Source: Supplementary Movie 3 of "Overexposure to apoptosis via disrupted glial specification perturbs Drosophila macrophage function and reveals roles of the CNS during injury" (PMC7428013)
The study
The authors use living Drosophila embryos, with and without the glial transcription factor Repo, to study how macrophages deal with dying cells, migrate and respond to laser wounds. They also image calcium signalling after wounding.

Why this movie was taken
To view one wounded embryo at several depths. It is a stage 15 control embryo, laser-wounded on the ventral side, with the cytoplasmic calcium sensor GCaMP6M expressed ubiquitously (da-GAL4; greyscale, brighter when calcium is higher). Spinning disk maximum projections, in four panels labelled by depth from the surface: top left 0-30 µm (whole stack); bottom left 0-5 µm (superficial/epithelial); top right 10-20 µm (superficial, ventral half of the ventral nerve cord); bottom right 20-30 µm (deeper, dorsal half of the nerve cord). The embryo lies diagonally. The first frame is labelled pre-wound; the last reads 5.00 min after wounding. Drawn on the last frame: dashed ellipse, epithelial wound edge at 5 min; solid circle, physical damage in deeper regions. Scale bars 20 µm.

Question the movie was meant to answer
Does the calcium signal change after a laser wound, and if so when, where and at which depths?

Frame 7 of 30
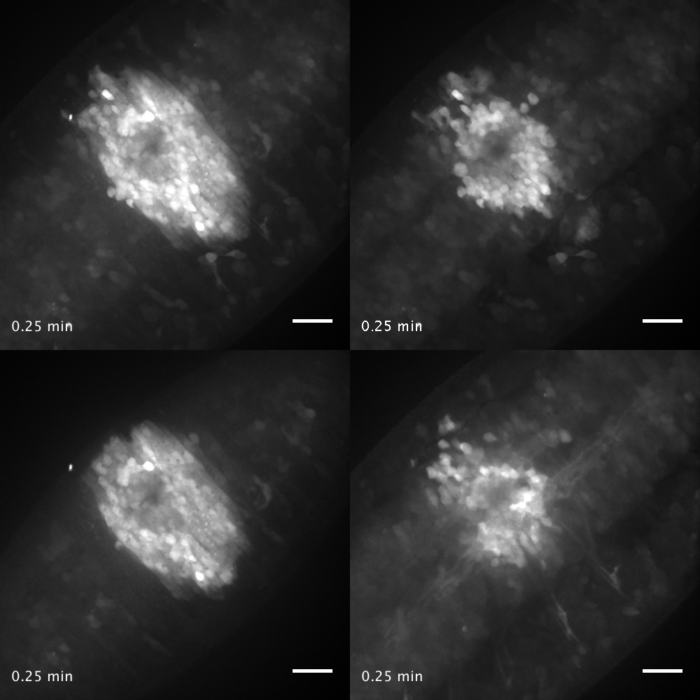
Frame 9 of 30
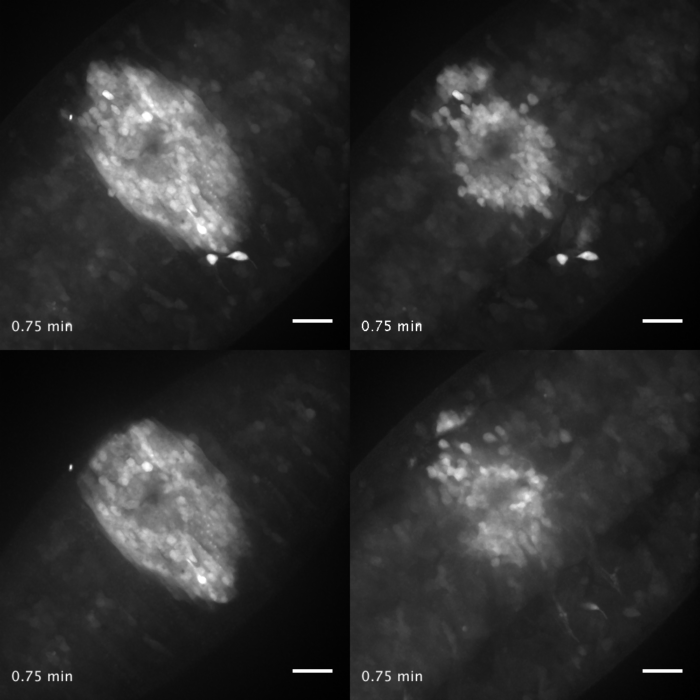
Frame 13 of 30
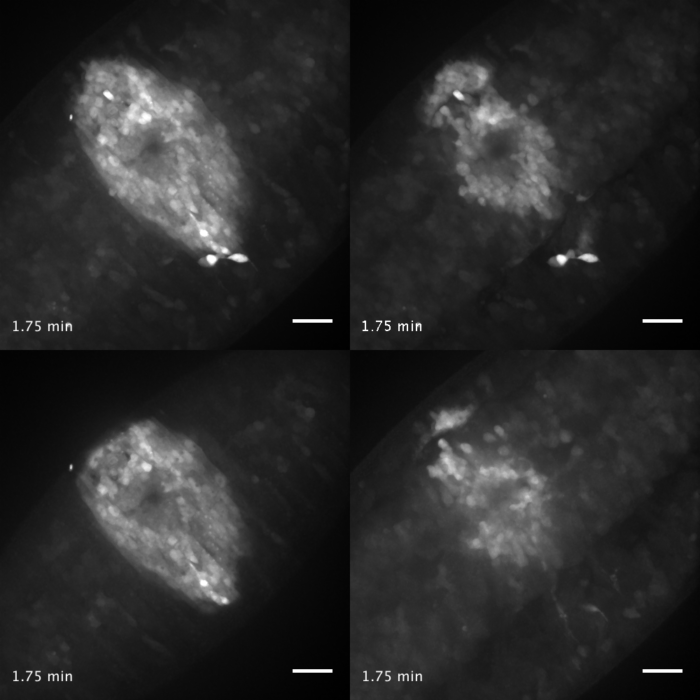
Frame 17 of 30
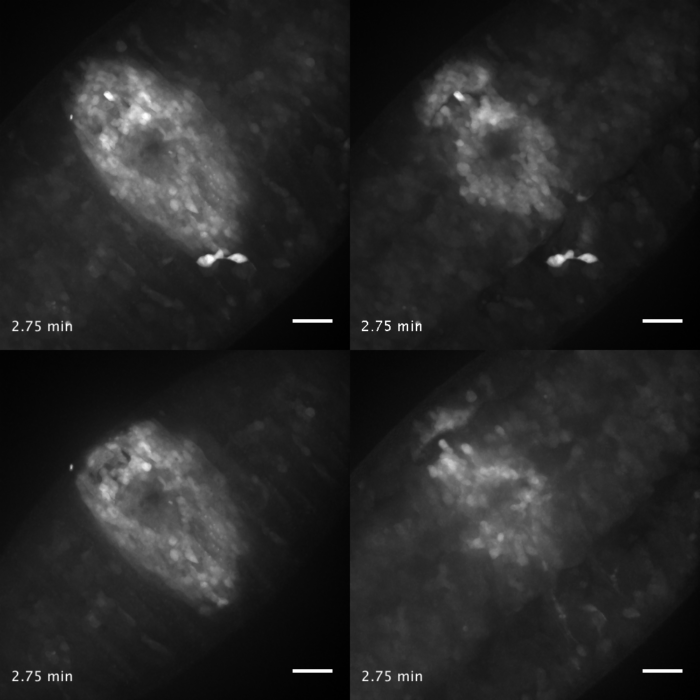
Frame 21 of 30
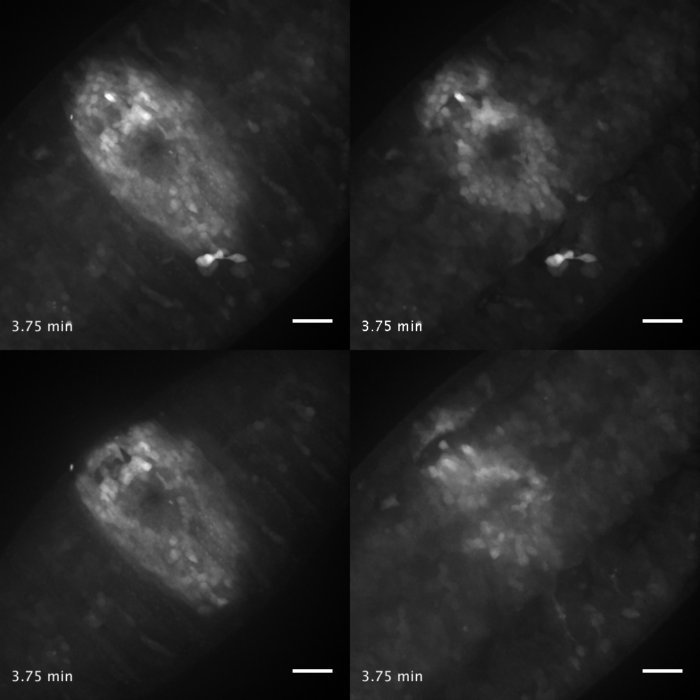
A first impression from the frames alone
Late, sequential and sustained calcium rise in a small row of spindle cells. Seen: two cells become among the brightest in the field after the first peak (0.25-0.75 min). Neighbours join by about 2.50 min, the outermost fades from about 3.25 min, and fainter cells below brighten later while the others stay bright. Each cell has its own rise and fall. Inference: peripheral neurons or glia with delayed release, local coupling or injury-driven firing. Their timing matches neither the axon flash nor the epidermal decay.

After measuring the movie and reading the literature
Body-wall cells light up one by one
In one laser-wounded fly embryo, six resident cells about 60 µm from the wound, possibly sensory neurons, raised their calcium signal at different times over half a minute to about four minutes, while seven measured cells in the neighbouring segments gave only a faint flash at time zero.

What cannot be settled comes first: no marker identifies these cells, nothing was perturbed, and the row was seen in 1 embryo. The sequence repeats in 0 of 3 other calcium movies; one single-cell likeness appears in 1 of 3.

The observation itself is real. When this embryo is lasered, epidermis and nerve cord brighten at once and decay. A small group of cells about 60 µm away follows another schedule. They are dimly visible before wounding, stay put apart from a 2 µm tissue drift, and 6 of 6 measured cells rise late: two at 0.5-0.75 min to about seven times baseline, two at 1.75 and 2.0 min, and two rounder cells, weakly (1.5-2.1x), at about 3.5 min. The outermost falls to half by 3.75 min while its neighbours stay bright. Background is flat.

A similar arrangement recurs in both neighbouring segments; there 0 of 7 measured cells rise late, though they flash faintly at time zero. Whether the epidermal signal reached those clusters was not measured.

The first reading needs narrowing. The epidermal front reaches the cluster's edge by about 0.5 min, when the first two cells rise, so the early members do match it locally. The later four do not: the front has stopped by then. A muscle-like patch beside the cluster brightens earlier, at 0.25 min, and is another possible source. There is no simple relay: the two early cells flank a dim one, and cells at equal distance differ by over a minute.

Identity is inferred. Shape, thin processes, segmental repetition and nearby nerves suggest a sensory cluster. In Movie 4 (elav-GAL4) one of six measured peripheral cells climbs from about 25 to 86 between 0.25 and 2.25 min and stays high; the other five do not behave so. Movie 2's crescent cells are not late (0 of 3 boxes). Glia or support cells remain a serious rival, since Movie 5 and Fig. 8g show late lateral signals. Direct axon injury fits the immediate nerve flash, but severed larval somata respond within seconds.

The authors print the bright cells, unmarked, in Fig. 7f and state that neuronal and glial calcium spreads beyond the wound, but quantify only the first post-wound stack. Epidermis-to-sensory-neuron signalling is known in larvae. What is left as new is the staggered timing within one embryonic cluster, not found in seven searches, a limited sample. I rate it a new case of a known kind.

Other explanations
1. Peripheral glia or sensory-organ support cells (20-25%). For: repo-GAL4 cells with lateral late rises; Fig. 8g lateral spread over 2 min. Against: those cells are broad or fibre-like. A mixed cluster is possible.
2. Axon injury, retrograde calcium or injury-driven firing as trigger (25-30%). For: nerves flash at time 0 and L1 is already 1.6x. Against: severed larval somata respond within seconds, not at 1.75-3.5 min; the nearby nerve fades while the cells rise.
3. Signal from the muscle-like tissue beside the cluster (15-20% as trigger). For: it rises at 0.25 min, before the cluster. Against: no link shown.
4. Gap-junction relay along the row (15%). For: touching cells. Against: L1 and R rise together while M between them is dim.
5. Epidermis cut by a deeper slice (<5%). Against: pre-wound spindle outlines; position R stays at 22-26 in the 0-5 µm panel.
6. Macrophages moving in, focus or drift (<3%). Against: fixed outlines, flat background and spots.
7. Membrane damage or dying cells (5-10%). For: long plateaus. Against: R returns to 1.8x and shapes stay intact.

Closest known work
Nearest: PMC7428013 (source; opened): same embryo; neuronal and glial calcium beyond the wound. Left as new: the minute-scale, cell-by-cell timing in one peripheral cluster.
PMC3629559 (passages opened): embryonic epidermal calcium wave through gap junctions; passages read do not cover deeper cells.
PMC11379402 (passages opened): larval class IV somata raise calcium within seconds of severing; direct injury, fast.
PMC8390926 (passages opened): laser damage beside a class IV dendrite evokes axonal calcium only; recordings of 30-45 s.
PMC12068870 (passages opened): larval epidermal stimulation activates sensory neurons and prolongs their calcium; no embryo wounds in passages read.
PMC3264548 (passages opened): calcium waves within seconds of injury in larval class IV neurons.

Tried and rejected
Movement into the slice, focus, drift, display scaling, repeated frames. Phase correlation failed; template tracking used instead. Distance-ordered wave and nearest-neighbour relay. Left-flank late signals lie in or under the patch at the curved edge and were not counted. Movie 2 crescents: 0 of 3 boxes late, so not a repeat. Elav movie: other 'late' blobs in a check peak mainly at 0.5 min and follow a registration jump at frames 6-7, so were not counted; two measured cells (E4 107 to 148, E6 55 to 116 at 0.25 min) may be affected by that jump. The late elav cell's own time-0 value (60) is also unreliable: its ROI catches a bright neighbour, and by eye the cell is dim.

